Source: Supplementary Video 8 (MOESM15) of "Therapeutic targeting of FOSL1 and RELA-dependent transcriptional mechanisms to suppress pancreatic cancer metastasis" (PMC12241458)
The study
The authors grow human pancreatic ductal adenocarcinoma cell lines, treat them with the inflammatory cytokine TNFα, the growth factor EGF, both or vehicle, and study cell movement and gene regulation.

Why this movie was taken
It is one of a set from a single-cell tracking migration assay. This one shows L3.6pl cells treated with TNFα and EGF together; companion movies show vehicle, EGF alone and TNFα alone. Single panel, bright objects on a dark background. The coloured outlines and lines appear to be the overlay of automated cell tracking software (outline of each detected object, and its track), with colours apparently only telling tracks apart. The fluorescent label is not stated in the text available. The paper gives imaging every 15 min over 48 h at ×10 for AsPC-1 cells; this file has 97 frames, so its exact interval and duration are unsure. No clock or scale bar is visible.

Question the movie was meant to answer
How do individual L3.6pl cells move over time when treated with TNFα and EGF together, compared with vehicle or either factor alone?

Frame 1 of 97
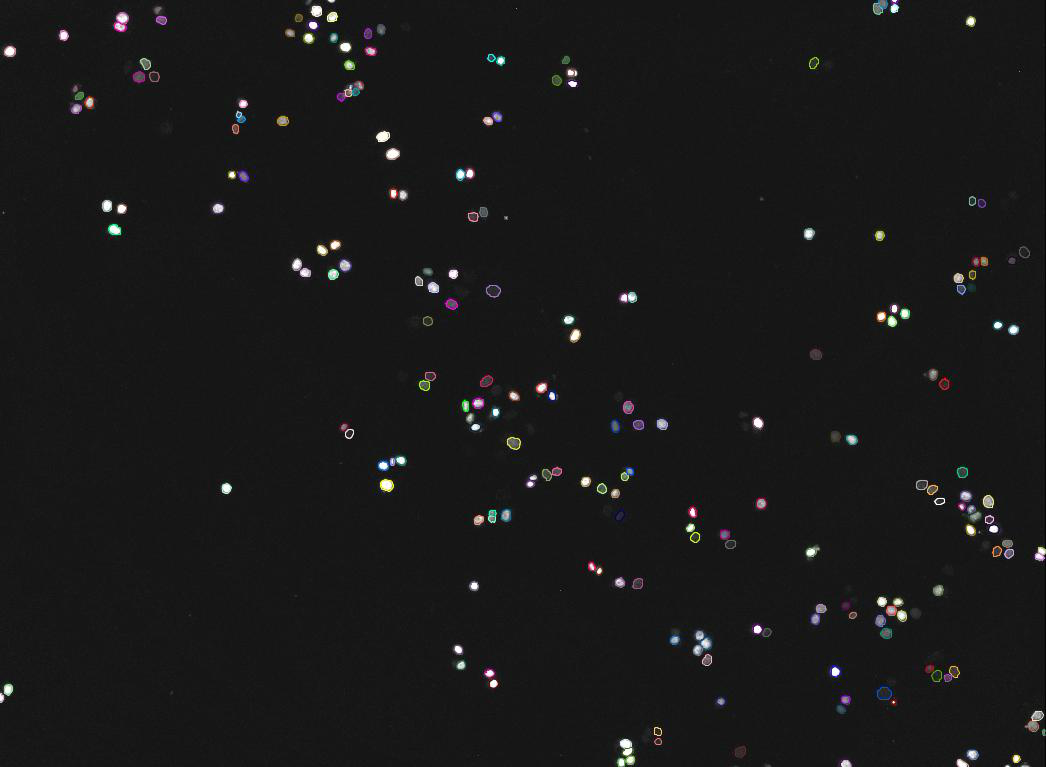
L3.6pl cells, a human pancreatic cancer line selected for metastasis, are sitting here as a sparse population of single cells, pairs and small loose groups, with wide cell-free space around them. The label fills compact, smooth ovals, so it is probably nuclear. The cell bodies, protrusions and junctions would then be invisible, and neighbours with separate ovals may still be touching. Many pairs are probably recent sisters, and the groups small colonies held by epithelial adhesion, though uneven seeding would look similar. Brightness differs widely between neighbours, most likely reflecting unequal label content.

These cells are receiving two signals. In other epithelial cells, EGF acts through EGFR, ERK and PI3K to drive actin protrusion, adhesion turnover and division. TNFα acts through its receptor on NF-κB and stress kinases, changing inflammatory, adhesion and matrix-remodelling genes over hours, and can kill cells when survival signalling fails. The assay asks whether both together make individual cells faster, more persistent or more willing to leave neighbours.

For now the system is at its starting point: each detected cell has an outline but no visible path, so motility cannot be judged. The open space means crowding should restrict movement little, while the groups offer a test of scattering.

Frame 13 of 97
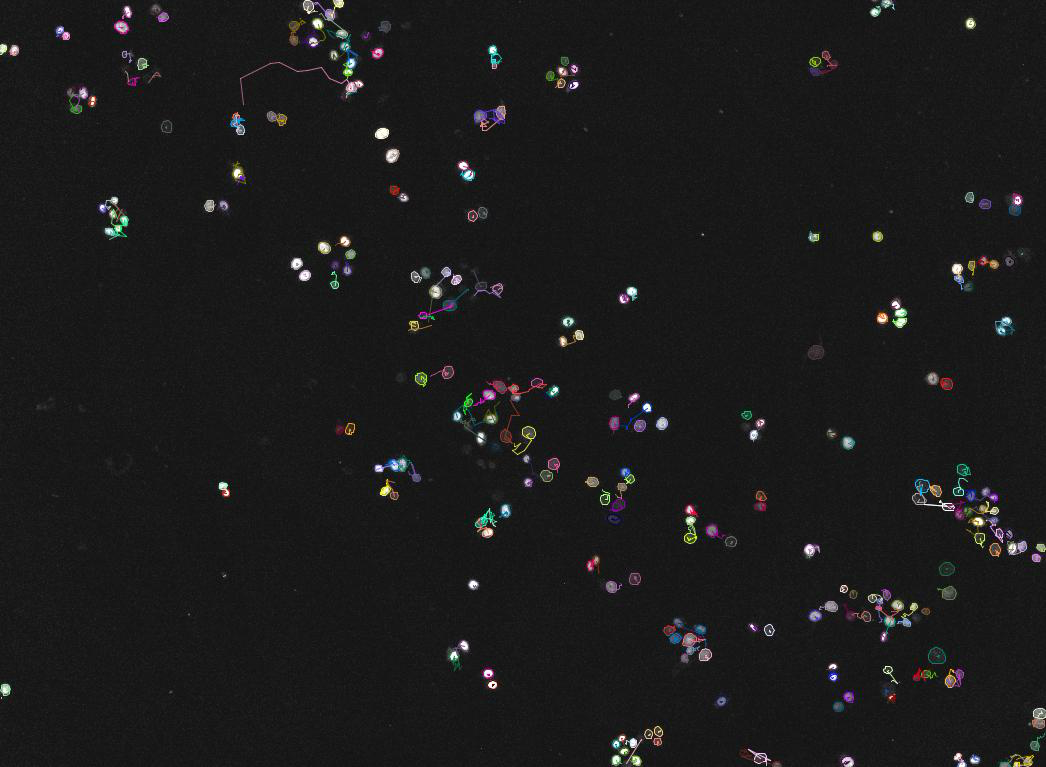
L3.6pl cells are already moving, but mostly in place: over these twelve intervals (3 h at 15 min, 6 h if the 97 frames span 48 h), most paths coil within one or two nuclear diameters of their start, and many isolated nuclei hardly shift. That fits protrusions that form and collapse without lasting polarity. Cells in the central loose cluster roam farther and turn often, so motility already varies under the same treatment. Colonies have not clearly scattered.

One cell travels much farther, one to three nuclear diameters per frame, then stops against the upper group by frame 9. It may be truly fast, or a rounded, weakly attached cell that drifted and settled. Straight paths joining neighbouring nuclei may be tracking swaps.

The population is also proliferating. In the upper group one nucleus narrows to a bright bar and becomes two separating bodies in the next frame, as expected of metaphase then anaphase; several lone nuclei have become close pairs, and the small left-hand triplet has gained nuclei. EGF need not be the cause, because these cells also cycle without it in routine culture.

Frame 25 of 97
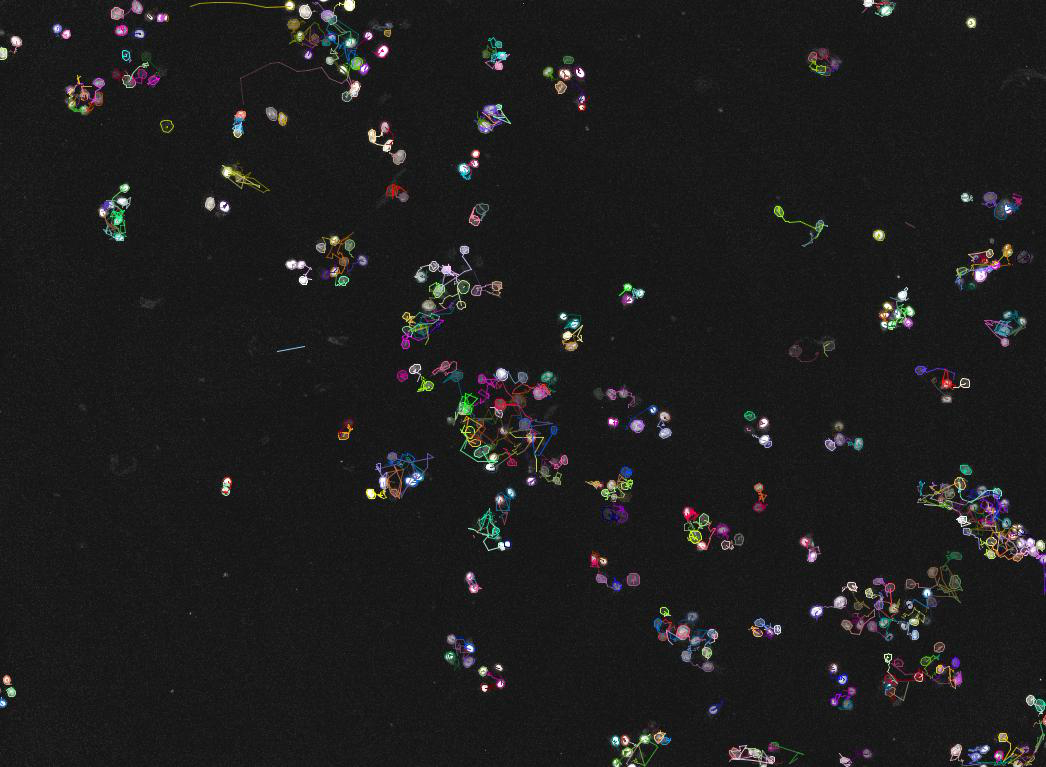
L3.6pl cells are multiplying quickly while still moving mainly within their colonies. The two bright nuclei below the upper group become three, then four, as each in turn condenses and splits, and several other pairs now hold three or four nuclei. Sister cells probably divide close together after inheriting similar cell-cycle timing. Detected nuclei rise about 1.5-fold over these twelve intervals, too much for 3 h of normal cycling, so the interval is probably nearer 30 min. A similar burst occurs in the companion vehicle field, so neither EGF nor TNFα need explain it; dim nuclei crossing the detection threshold may add.

Central-cluster cells keep reversing and crossing each other's paths, yet mostly stay in one territory. This fits motile cells held by neighbour contacts, with no clear scattering; confusion between neighbours could add to the tangle.

Outside colonies, behaviour varies. One very bright, round, haloed body hops up to about three nuclear diameters per frame back and forth past a dim neighbour, more like a rounded, loosely attached cell than one crawling with a switching front. By contrast, a probable daughter of a lone cell moves several nuclear diameters from its sibling. Other lone cells barely move or divide.

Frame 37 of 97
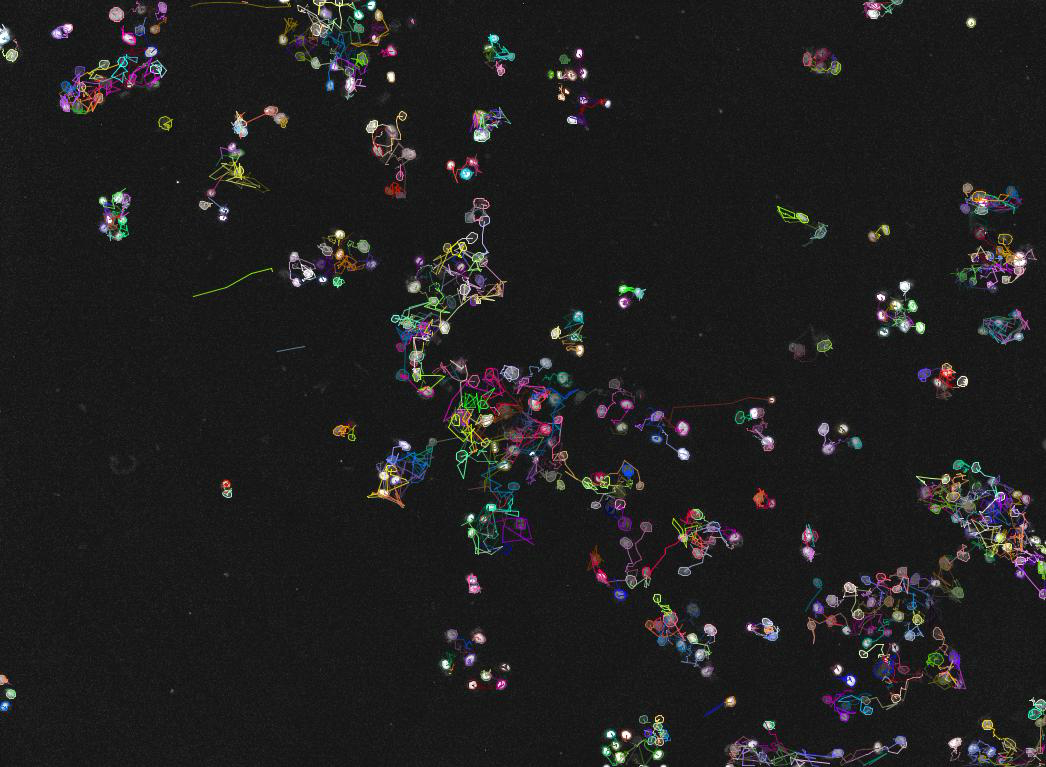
L3.6pl colonies are now growing into one another. Nuclei bridge the gap between the upper cluster and the central one, and two upper-left groups become a single band. Continued division probably adds cells while motile edge cells close the remaining gaps, because nuclei keep accumulating around existing groups as paths lengthen and turn back. This still looks more like expansion with local mixing than wholesale scattering. One exception is a cell that does leave a compact colony beside the central mass: its nucleus can be followed alone in the gap for several frames as it crosses to a neighbouring group, stepping up to about three nuclear diameters at a time.

Two objects instead cross open ground in nearly straight lines. One is small and bright and covers roughly two to three nuclear diameters per frame; the other is faint and stops at the edge of a group. Both travel in the same direction as the earlier fast cell, so passive drift of loosely attached or dying cells now explains that cell better than exceptional motility. Meanwhile, some isolated cells remain almost stationary, showing that treatment alone does not make every cell migratory.

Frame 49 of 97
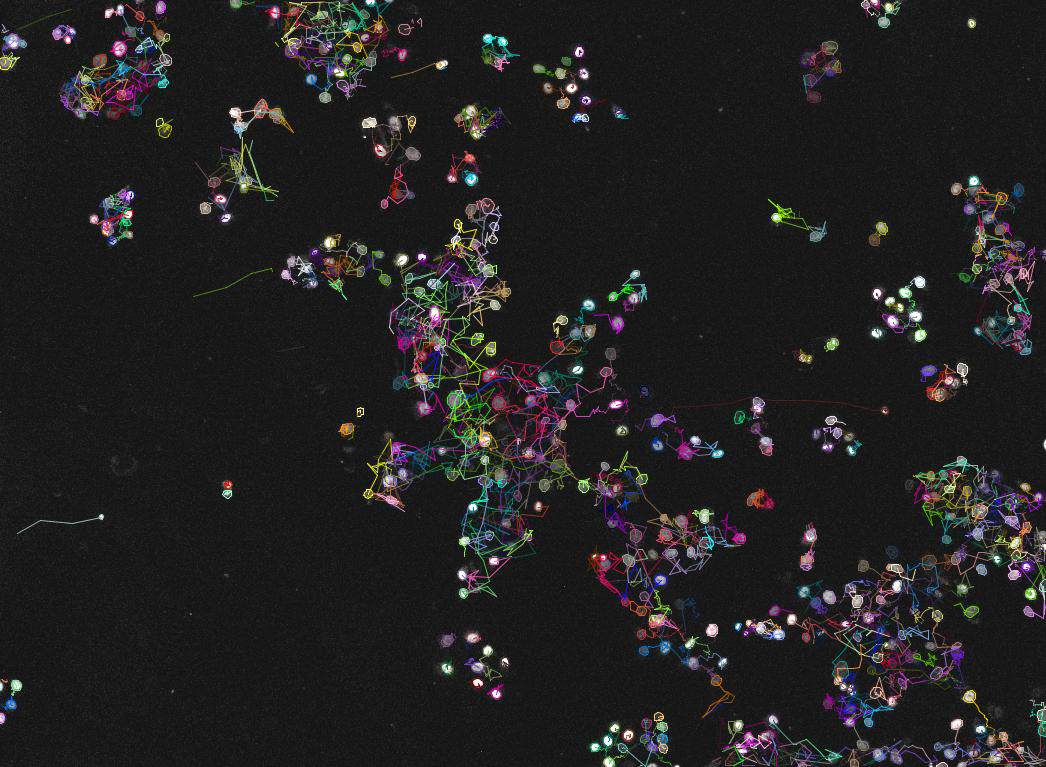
L3.6pl cells are joining their separate colonies into sheets and branching strands. The upper and central clusters are now one continuous mass, the lower colony reaches the pair beneath it, and cells from two small groups form a chain toward the centre's upper edge. Three right-hand groups have also merged into a column. Nuclei accumulate at the same time, so division probably supplies cells while edge cells move into the gaps and stay near neighbours they meet. Cadherin contacts could do this, but they are not visible.

Motility still varies between cells. The dimmer, larger nuclei of the central mass roam and turn, whereas bright nuclei take shorter steps, and the bright colony at right gains cells while widening only modestly. Its cells may be less flattened or more tightly attached.

The small straight-moving object soon stops and then stays put, and a new one enters from the left. A nucleus-sized bright body also drifts in near the upper cluster, settles by frame 40 and appears as two touching bodies in the next frame. It may be a loosely attached cell finishing division, since mitotic cells round up, or a doublet turning. The shared direction and abrupt stops strengthen the case for drift followed by settling or snagging.

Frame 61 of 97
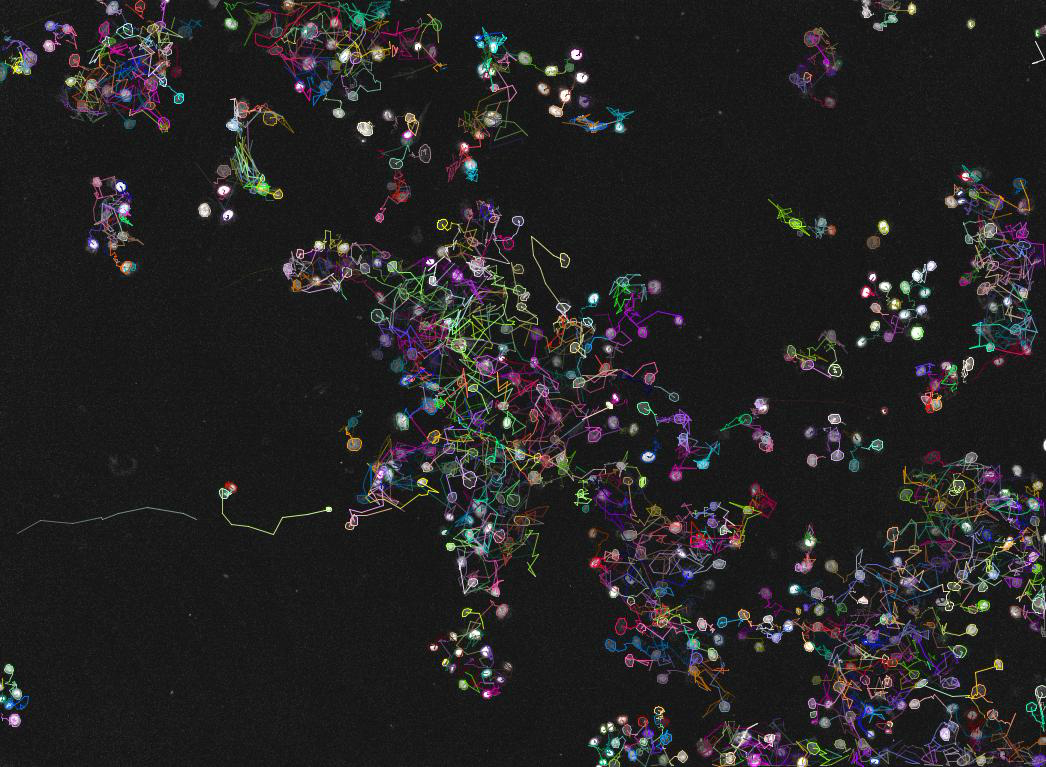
L3.6pl cells are pushing the edges of their merged sheets outward while continuing to multiply. Along the free flank of the central mass facing the right-hand colonies, several nuclei follow mostly outward paths, whereas interior nuclei still turn and tangle. Open space on one side and neighbours on the other could bias protrusion this way. Division behind the edge may also push cells out, and neither force is visible. In the last few frames two neighbouring nuclei, perhaps sisters, also step out from the left flank. Most leading cells stay close to others, so this resembles spreading with loosening margins more than full scattering.

The two large lower-right masses now run together, and the central mass's lower tip has nearly reached the colony below. The bright colony on the right also spreads as it gains nuclei, from about six to eight nuclear diameters across, with gaps of dark ground between its nuclei.

The small object that entered from the left keeps moving the same way, passing just below an isolated pair. The new path beginning at that pair is a tracking handover to this drifting object rather than a cell leaving its sister, because both members of the pair stay put.

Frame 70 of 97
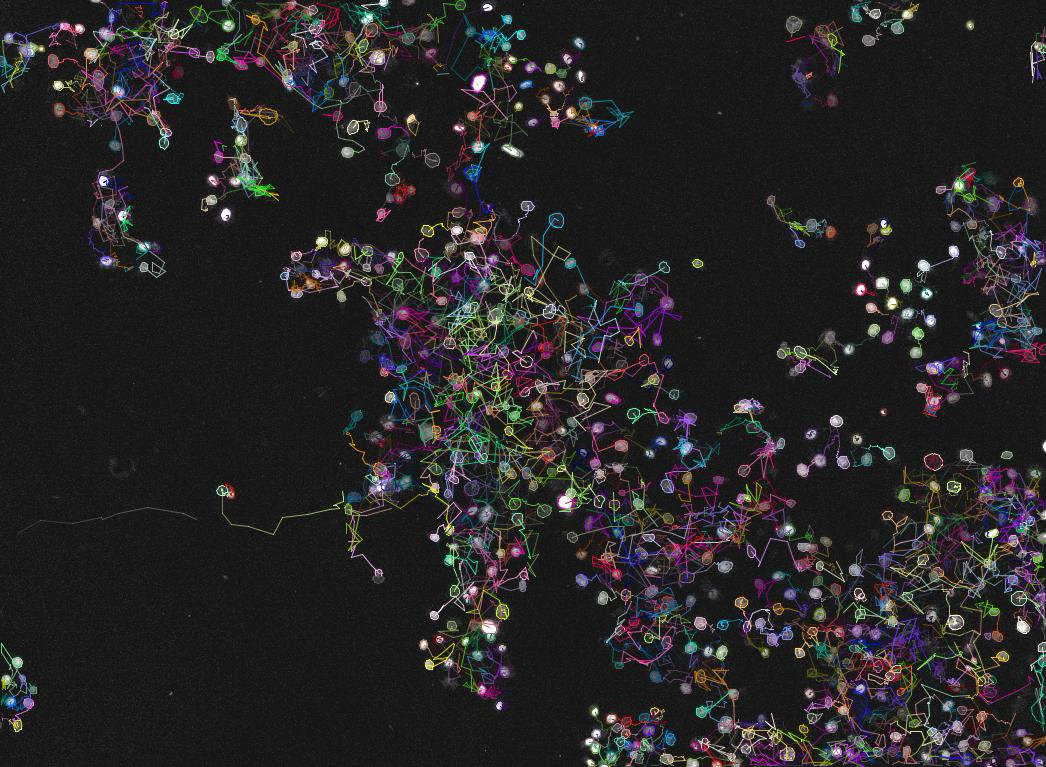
L3.6pl colonies keep fusing, so the population is turning into a connected network. The central mass now meets the colony below it through a continuous string of nuclei, its flank reaches the neighbouring lower-right mass, and the two large upper-left groups join along the top. More nuclei sit in the gaps, so division and edge movement probably both contribute. Interior paths still turn back repeatedly, suggesting cells mix locally rather than stream together. The bright colony at right also loosens, its nuclei now about two nuclear diameters apart.

The two cells that left the central mass's left flank part ways: one turns back to the flank, while the other ends several nuclear diameters out in open ground. Their stepwise, turning paths look more like crawling than drift, making them good candidates for departure, though an uncommon one here. The drifting object, by contrast, has stopped at that same flank, and its path now seems to run on into the mass, probably through a tracking handover.

A few bodies become very bright. One near the lower colony swells over two or three frames into a bean shape nearly twice the length of a nucleus and stays bright, although less so at the end. Another in the mass also stays bright for several frames. Their size and persistence suggest rounded, perhaps dying cells or clumps more than ordinary mitoses.

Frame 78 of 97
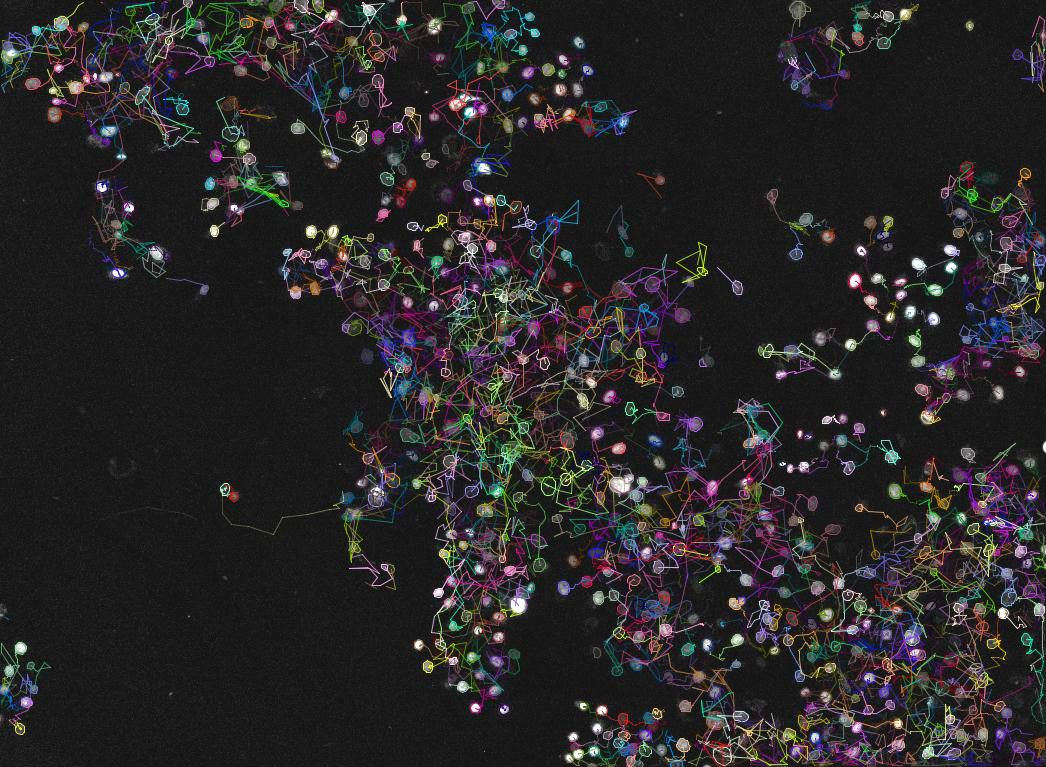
L3.6pl cells are still filling in their network, and its margins are loosening a little. Beyond the central mass's upper-right edge, a few single nuclei now sit in open ground with angular, stepwise paths, and one cell moves off from the tip of the left-hand strand. These probably crawl, because they turn or move in different directions rather than sharing a drift. Departure does not guarantee persistence: the outermost cell beyond the mass's left flank has since wandered back and forth within about two or three nuclear diameters. Most cells still turn back among neighbours.

Division probably continues in the small group above the lower-right mass, where nuclei multiply close together. The bright colony at right is no longer compact: its nuclei sit two or more nuclear diameters apart with little path crossing, so its cells have drawn apart without roaming as far as the dimmer cells of the central mass.

Two very bright objects persist throughout while shifting several nuclear diameters across crowded cells. This further favours rounded, weakly attached cells above the layer, perhaps dying, over brief mitotic rounding, although prolonged mitosis or confusion between neighbours remains possible.

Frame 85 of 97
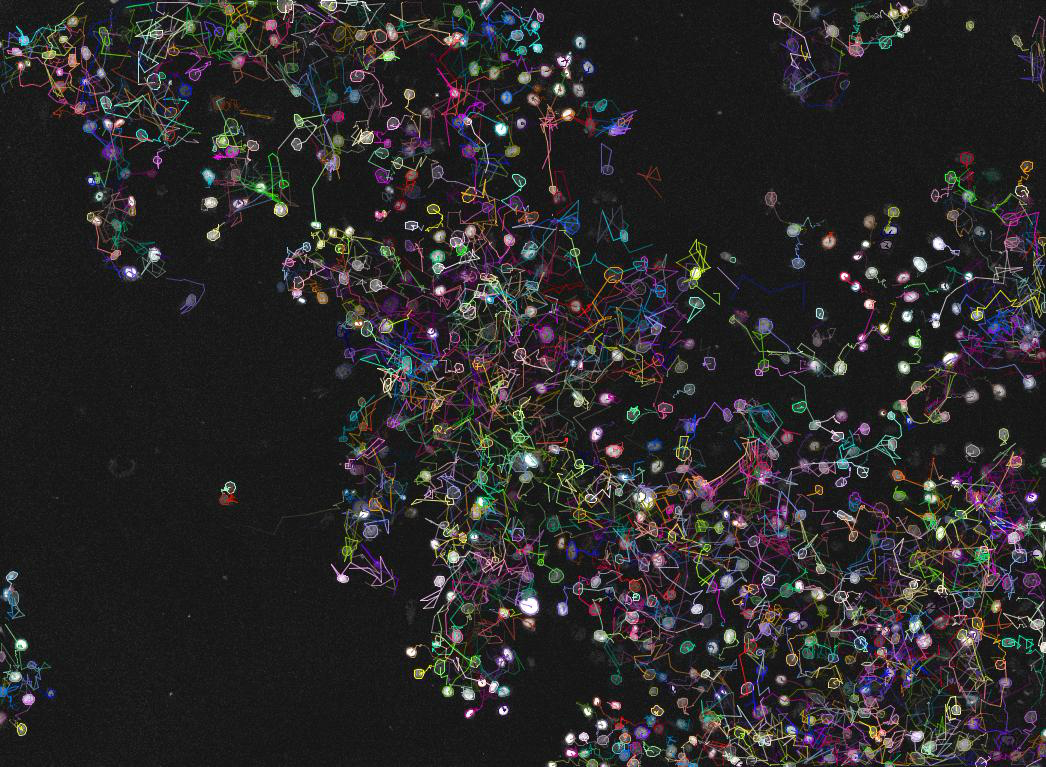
L3.6pl cells are closing the open strip between the central mass and the right-hand colonies, mainly as scattered individuals rather than an advancing sheet. Several dim, spaced nuclei with angular paths now lie in it, and the small group above the lower-right mass is connecting with the short strand beside the bright colony. These cells probably come from both sides, though new detections of dim nuclei could add to the count. The bright colony keeps nearly the same footprint, so the filling owes more to its surroundings.

Departing cells still do not persist. The cell at the tip of the left-hand strand has curved back, and the cell off the central mass's left flank still shuttles locally. The far-left isolated pair remains nearly still.

The large, very bright object near the central mass's lower tip shifts only about one diameter, but stays bright in every frame. That further favours a rounded or dying cell, or a small clump, over ordinary mitosis; similar bright objects persist higher in the mass.

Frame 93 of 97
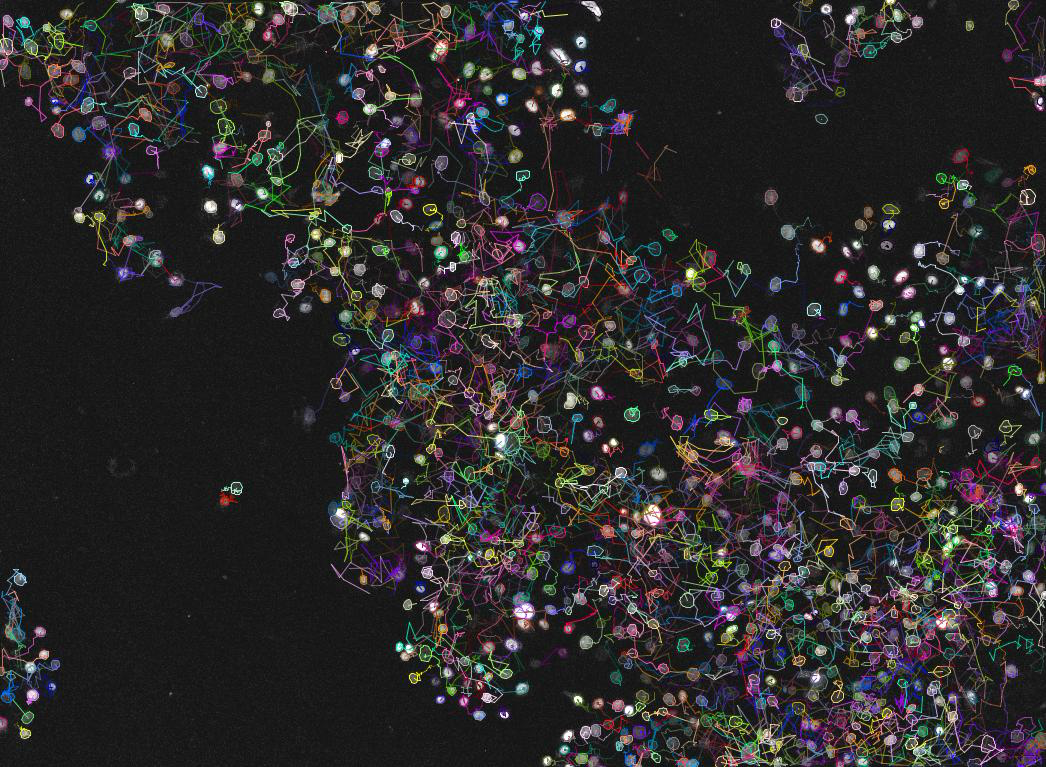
L3.6pl cells are still closing the last gaps in their network, more by thickening than by advancing. Between the central mass and the right-hand colonies, dim, spaced nuclei remain scattered and link with angular paths, while the notch above the lower-right mass narrows as nuclei enter from its edges. Division probably supplies part of this, but the crowded interior makes individual births hard to follow. Interior cells keep turning back, as expected if neighbours limit lasting polarity.

Departure remains rare and short-ranged. A dim nucleus now sits just outside the central mass's left flank, perhaps a new leaver, but it lacks an outline and may be an out-of-focus cell. The earlier leavers stay close to where they were, the isolated pair hardly moves, and the bright colony keeps its footprint.

The very bright objects near the central mass's lower tip and within the masses persist with only small shifts, so they still look more like rounded or dying cells, or clumps, than ordinary mitoses. Without a death marker, TNFα toxicity cannot be inferred.

